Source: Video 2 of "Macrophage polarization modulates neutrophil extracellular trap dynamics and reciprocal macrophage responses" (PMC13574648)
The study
The authors culture human blood monocyte-derived macrophages with neutrophils from the same donor, under different polarizing cytokines (M1: IFN-γ/LPS; M2: IL-4/IL-13), and study neutrophil extracellular traps (NETs, released chromatin), neutrophil death and macrophage state.

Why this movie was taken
It is a live-cell recording of a macrophage–neutrophil co-culture, one donor, with polarizing cytokines given at the same time as the neutrophils. Two such videos exist, and this file has no caption. From file order it is probably the IL-4/IL-13 (M2) condition, but this is not confirmed. Red: neutrophils labelled with CellTrace Far Red. Green: SYTOX Green in the medium, used to monitor extracellular DNA; it also stains the DNA of cells whose membrane is compromised. Grey: brightfield; macrophages carry no dye of their own. Single panel, widefield, 20× objective, 37 °C, one image every 15 min for 14 h (clock in h:min, 00:00 to 14:00). Scale bar 20 µm.

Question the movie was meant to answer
How do the extracellular DNA signal and the neutrophils change over time alongside macrophages in this polarizing condition, and where is the DNA signal relative to the cells?

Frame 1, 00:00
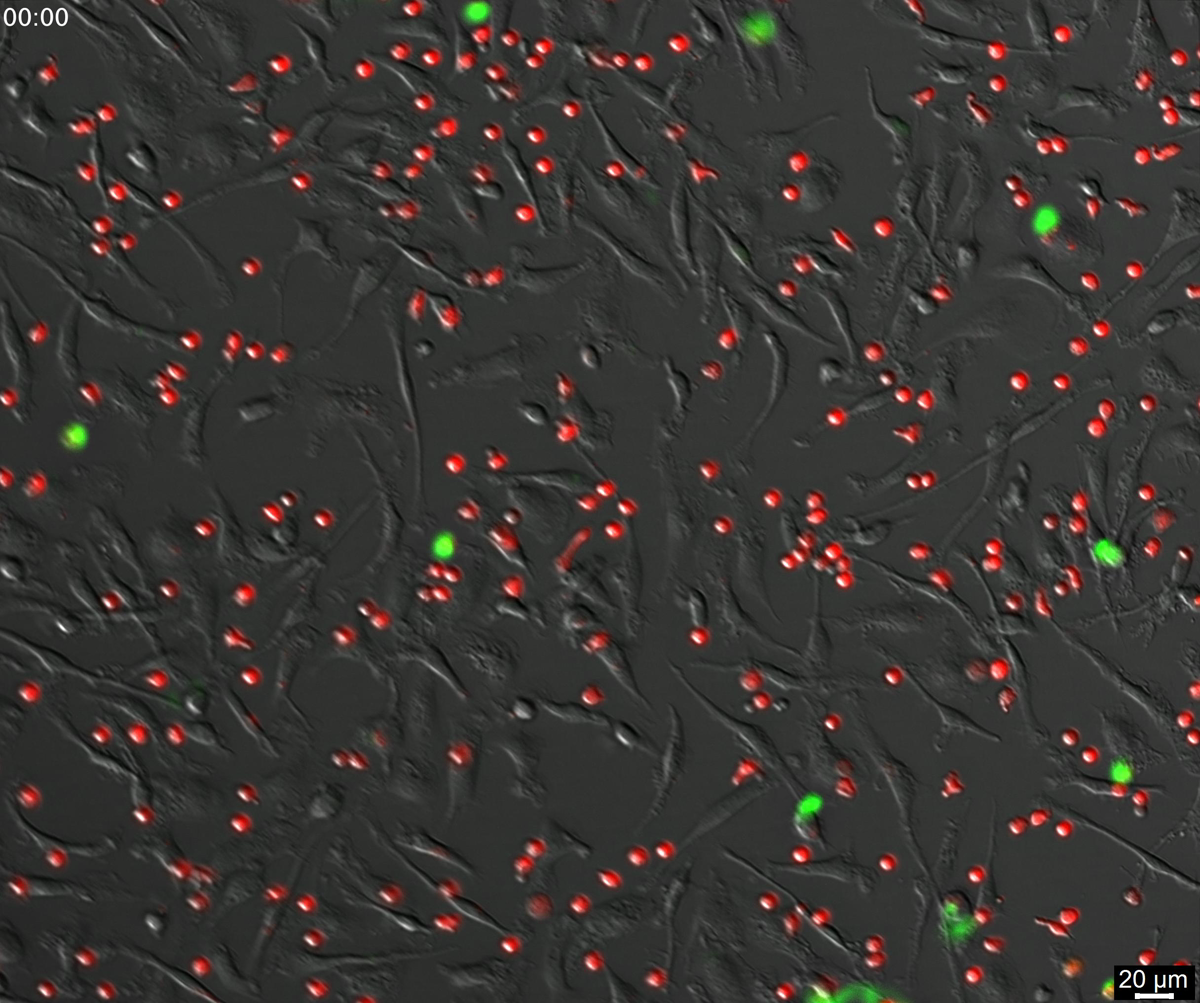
Two phagocytes from one donor share this dish. The macrophages, which matured from monocytes over days, adhere as long spindles with thin processes, with some broader, flattened cells among them. The neutrophils, just added and carrying CellTrace on their intracellular proteins, are short-lived cells with three main fates. They can stay alive, die by apoptosis with the membrane initially sealed and be engulfed by macrophages (efferocytosis), or lose membrane integrity, sometimes expelling decondensed chromatin as NETs. SYTOX cannot cross an intact membrane, so it reports exposed DNA, whether in a leaky corpse or in released chromatin. The experiment asks how the macrophages and the cytokines, probably IL-4/IL-13, shift the balance among these fates.

At the start, nearly all neutrophils are intact: they hold CellTrace and exclude SYTOX. Most are still round, but a minority are already elongated or lobed, as expected of cells that are adhering and beginning to crawl. Many lie against macrophages, so contact is already established.

About ten SYTOX-positive bodies are present. Most are compact and nucleus-sized with little CellTrace, so they are probably cells that died before imaging, possibly including macrophages. Two patches near the lower edge are more diffuse, which could be spread chromatin, but a single frame cannot establish NETs. The macrophages' spindle shape alone does not prove M2 polarization, since the cytokines have only just been added.

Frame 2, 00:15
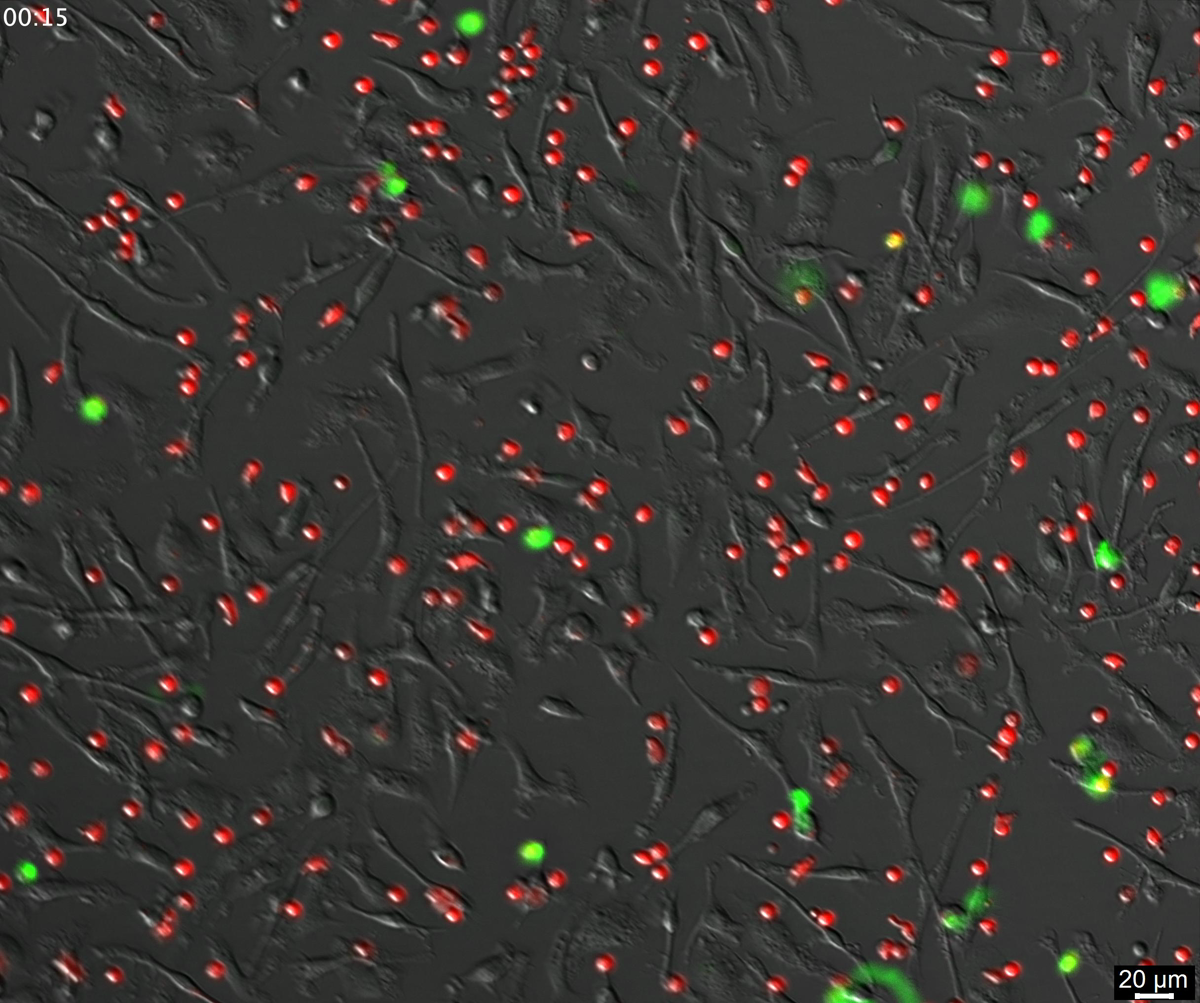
A small group of neutrophils is now SYTOX-positive, while most still exclude the dye and keep CellTrace. Exposed-DNA sites rise from about ten to roughly sixteen. Several compact bodies carry both labels, so these are neutrophils whose membranes leak before their labelled protein is lost. Some may have died here, but others could be damaged cells that drifted in, since loose cells shift between frames and one earlier SYTOX body has gone.

Three new hazy patches at upper right are wider than a neutrophil. The faintest surrounds a neutrophil with both labels, which would fit chromatin spreading from it. Defocused corpses could look similar, and classical NET release usually takes hours, so NETs remain a guess.

The DNA beside macrophages largely persists, including a body held where several processes converge. One spread macrophage still shows CellTrace specks next to a DNA body, possibly neutrophil debris taken up before imaging. The macrophages keep their shapes, as expected this soon after cytokine addition.

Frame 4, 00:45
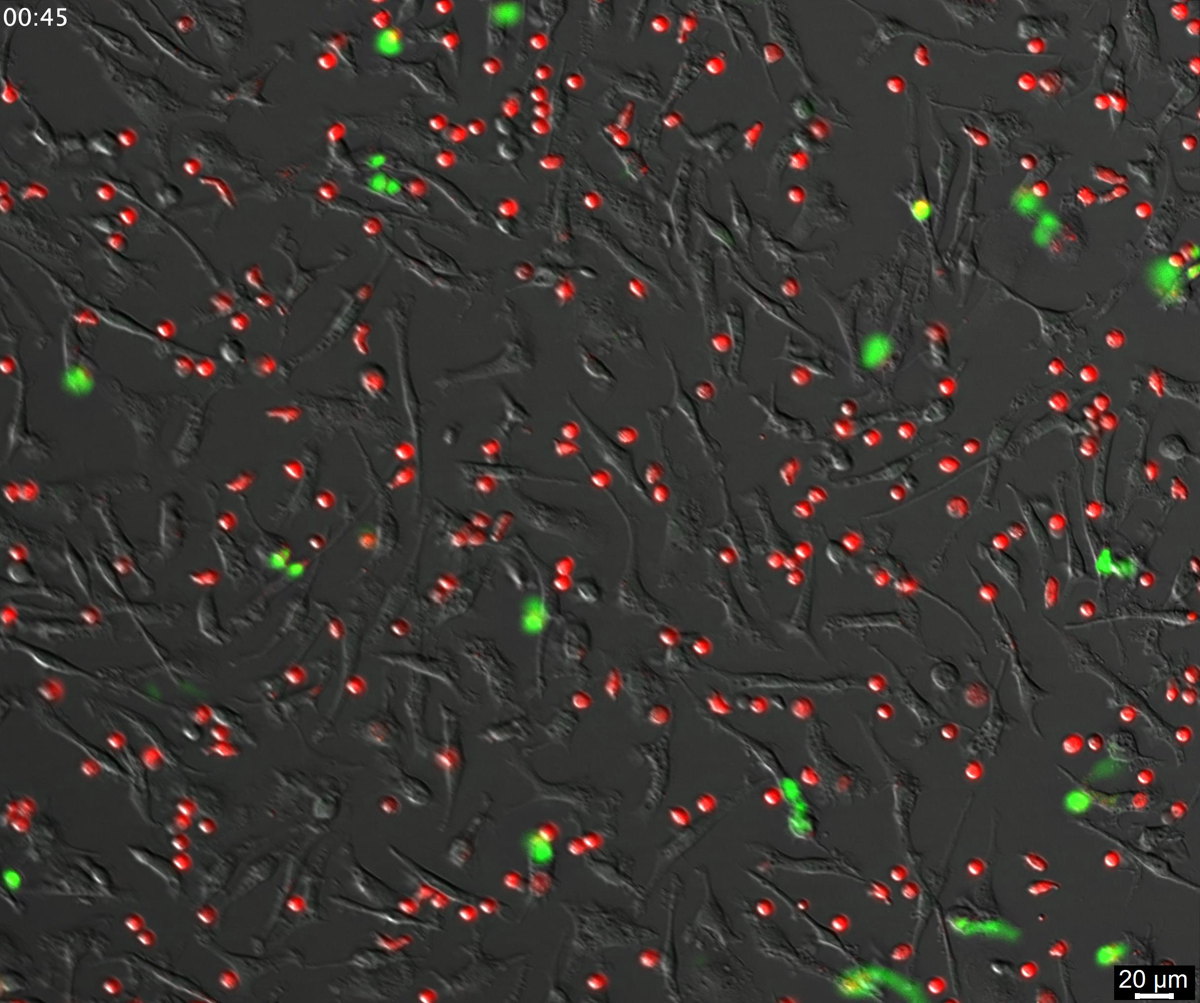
A trickle of neutrophils is losing membrane integrity, while most still keep CellTrace and exclude SYTOX. Left of centre, a doubly labelled body appears by 00:30, and two small SYTOX bodies with less CellTrace lie there by 00:45. If these come from one neutrophil, it leaked protein while its condensed nuclear fragments stayed behind. Another doubly labelled neutrophil now lies on a macrophage's spindle, with stronger SYTOX as more dye reaches its DNA; engulfment is not visible.

The best evidence yet for loose extracellular chromatin is near the lower edge, where clumped DNA draws out into a streak about 35 µm long, well beyond one neutrophil. Crawling cells or fluid flow could be stretching it, and a NET or a lysed nucleus could be its source.

My reading of the faint upper-right haze as spreading chromatin is weakened: it vanished by 00:30, and a brighter, rounder body appeared nearby, possibly a floating corpse that settled. DNA beside macrophages mostly persists, so clearance is not yet evident.

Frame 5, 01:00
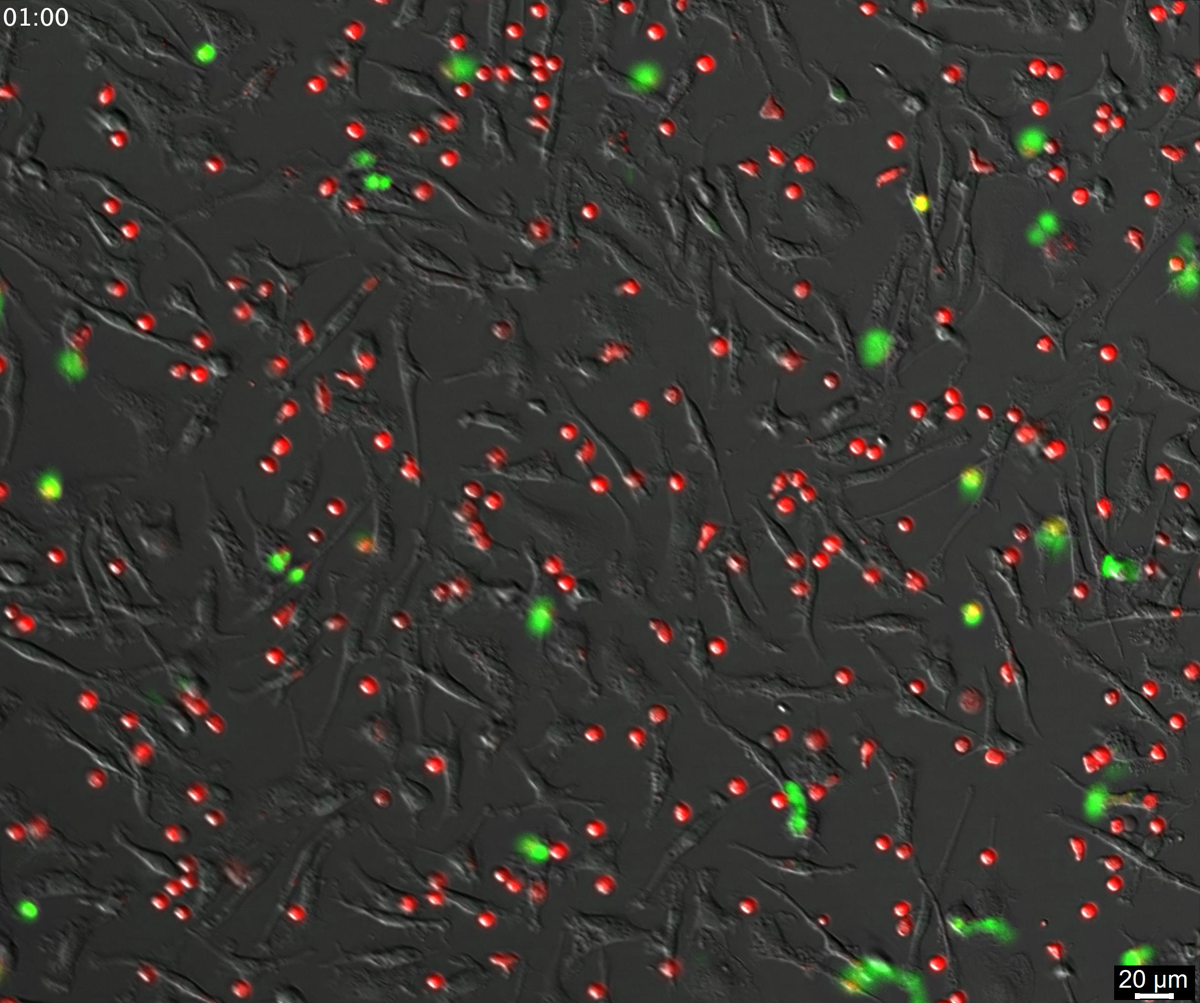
More neutrophils are crossing into leaky death, though most still hold CellTrace and exclude SYTOX. Among the macrophages right of centre, three doubly labelled bodies sit where none did at 00:45, and another appears at the left edge. They still contain labelled protein, so their membranes probably failed recently. With 15 min between frames, I cannot tell whether they died here or drifted in. Their slight blur and the shift between SYTOX and CellTrace suggest loose cells above the focal plane moving between exposures, so the soft halos need not be NETs.

The neutrophil on the macrophage spindle keeps its CellTrace, so leakage does not empty a cell of protein quickly; covalently labelled protein can remain in the corpse. Its SYTOX, however, is about a quarter lower than at 00:45. This could be the start of DNA loss in a held corpse, though one step could also be focus.

Loose and anchored DNA behave differently. Several round bodies shift or vanish, while clumps at macrophage tips and the streak near the lower edge stay put. The curved DNA below that streak, about 50 µm long, has thickened, consistent with adherent, deformable chromatin. Macrophage clearance is not yet clear.

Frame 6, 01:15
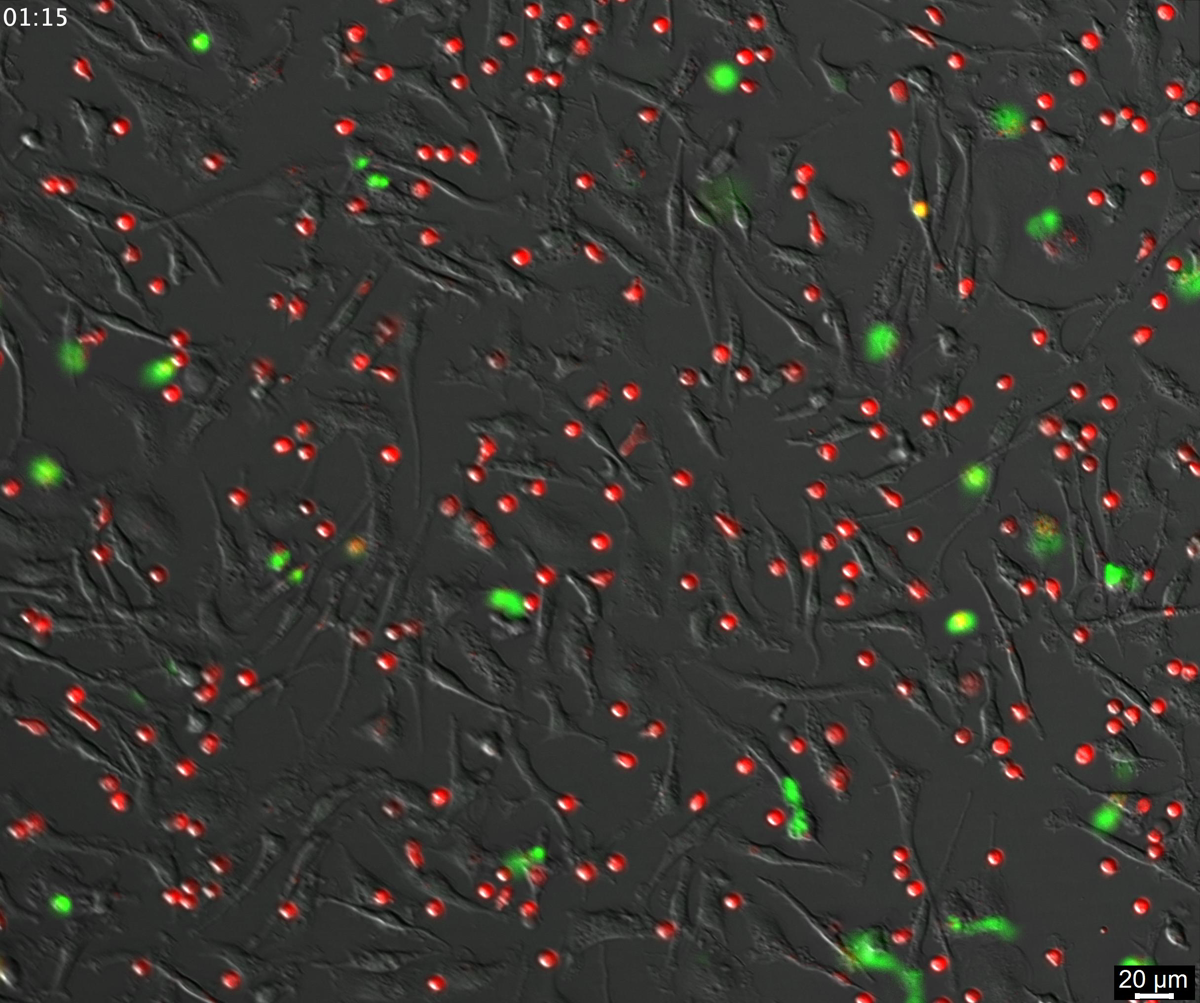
The neutrophil held on the macrophage spindle is losing its DNA signal while its protein stays: SYTOX is now about half its 00:45 level, and CellTrace has hardly changed. The cell is still sharp and in the same place, so focus is a poor explanation. DNA digestion in a corpse that the macrophage holds or has engulfed fits best, although an acidic phagosome might also weaken SYTOX.

Neutrophil death continues slowly elsewhere, and most cells still hold CellTrace and exclude SYTOX. Exposed-DNA sites stay just under 30. One new doubly labelled body lies beside neutrophils at left, while at least one loose body from the top is no longer in its place, so drift could account for much of this turnover. Right of centre and near the left edge, blurred loose bodies change their apparent balance of the two labels, which height above the focal plane could produce.

Anchored DNA is being reshaped. The free end of the lower-edge arc has climbed about 15 µm while its other end stays fixed, and the clump at one macrophage's tip remains attached but slightly more drawn out. Pulling by macrophages or crawling neutrophils could do this, as could flow. These larger clumps do not yet shrink. A very faint haze near upper centre could be dispersed chromatin, but a defocused floating corpse is equally plausible.

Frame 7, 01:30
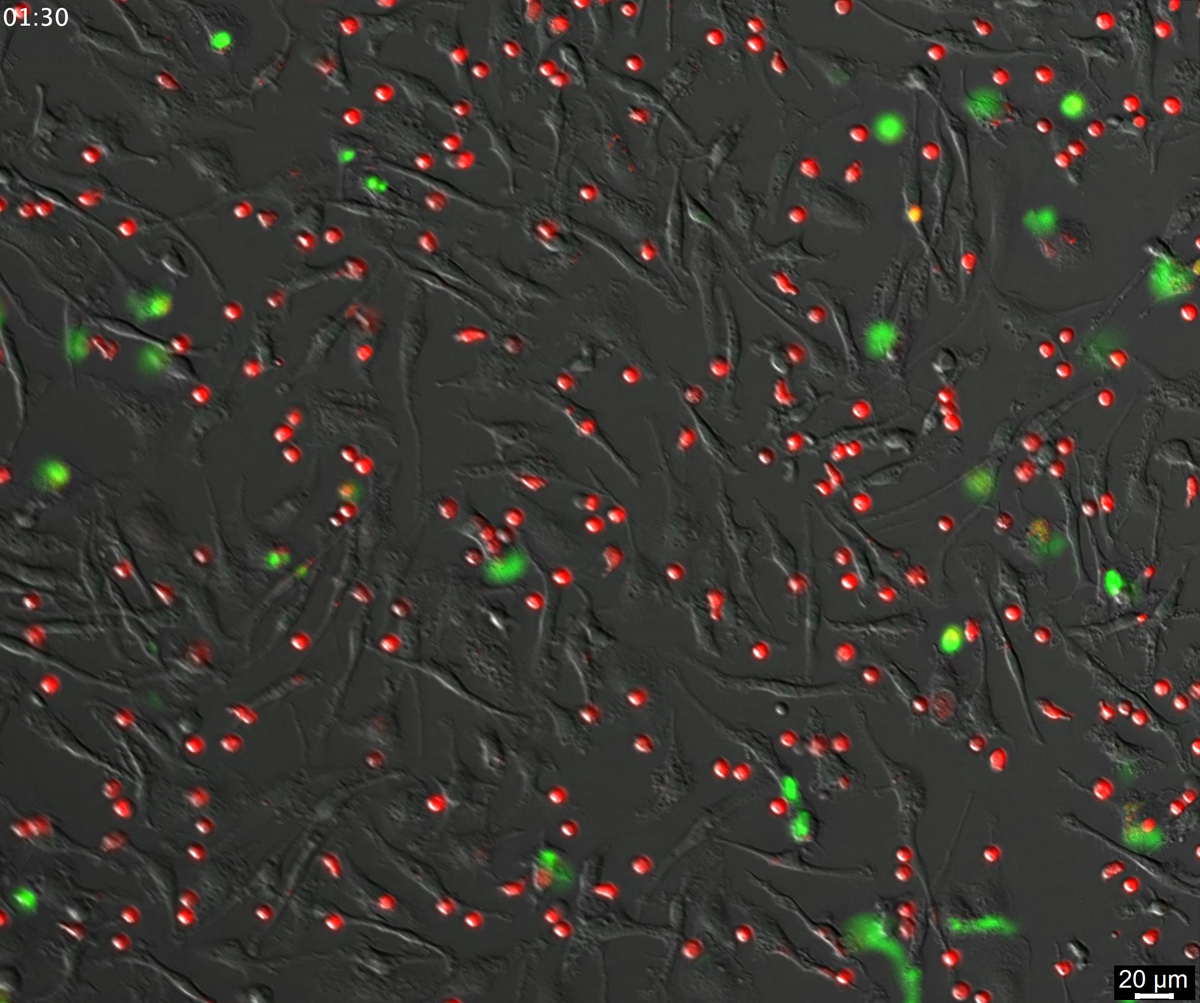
Held corpses are dimming one after another, while loose ones stay bright. The neutrophil on the spindle keeps its CellTrace but only about a third of its 00:45 SYTOX. Two more compact sites on macrophages, the pair left of centre and the lobed clump at upper left, have lost about half of theirs. DNA digestion by the macrophages that hold them fits this pattern.

New death has barely advanced: exposed-DNA sites remain about 30, and most neutrophils still hold CellTrace and exclude SYTOX. Many have changed position and some are elongated, consistent with crawling, though loose cells may also drift. A new doubly labelled body near the left edge and a compact SYTOX body at upper right could be local deaths or arrivals.

The DNA mass left of centre has shifted about 20 µm to lie against a neutrophil cluster, which may be dragging it. At the macrophage tip, the attached DNA now forms two lumps with little between them, and the free end of the lower-edge arc rises further, close to a macrophage spindle. Tugging, flow or chromatin recoil could explain this reshaping. The upper-centre haze has vanished, favouring a floating corpse.

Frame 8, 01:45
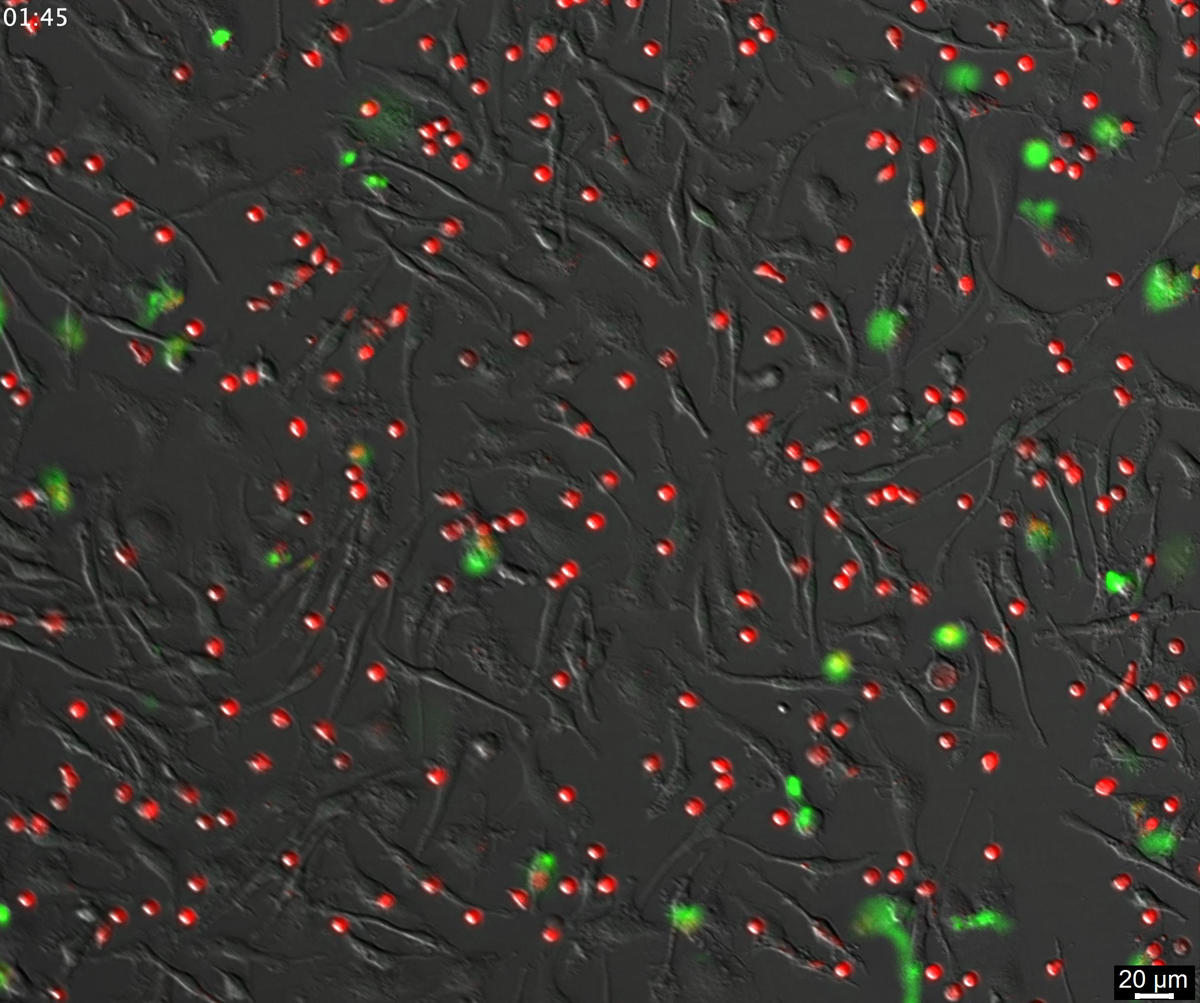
Macrophages are clearing the small corpses they hold before they clear the large DNA masses. The neutrophil on the spindle has about a quarter of its 00:45 SYTOX left and nearly all its CellTrace, and the pair left of centre dims further in place.

Membrane failure continues at a trickle: exposed-DNA sites remain near 30, and most neutrophils still hold CellTrace and exclude SYTOX. A doubly labelled body beside a long spindle at lower right of centre and a SYTOX body near the lower edge are new, but two bodies at upper right have left their places, so arrivals may explain the new ones as well as local deaths.

The DNA left of centre has moved about 15 µm with its neutrophil cluster and now overlaps CellTrace. This supports crawling cells dragging or contacting it, though attraction to it is unproven.

At the right edge, DNA at a macrophage process spans about 20 µm, twice a neutrophil's width, and carries CellTrace specks. It could be spread chromatin with neutrophil debris, or a dead macrophage that had eaten neutrophils. The lower-edge DNA has become a curved band about 60 µm long.

A rounded, SYTOX-negative cell at lower right has faint internal CellTrace; it may be a macrophage holding neutrophil protein or a swollen neutrophil.

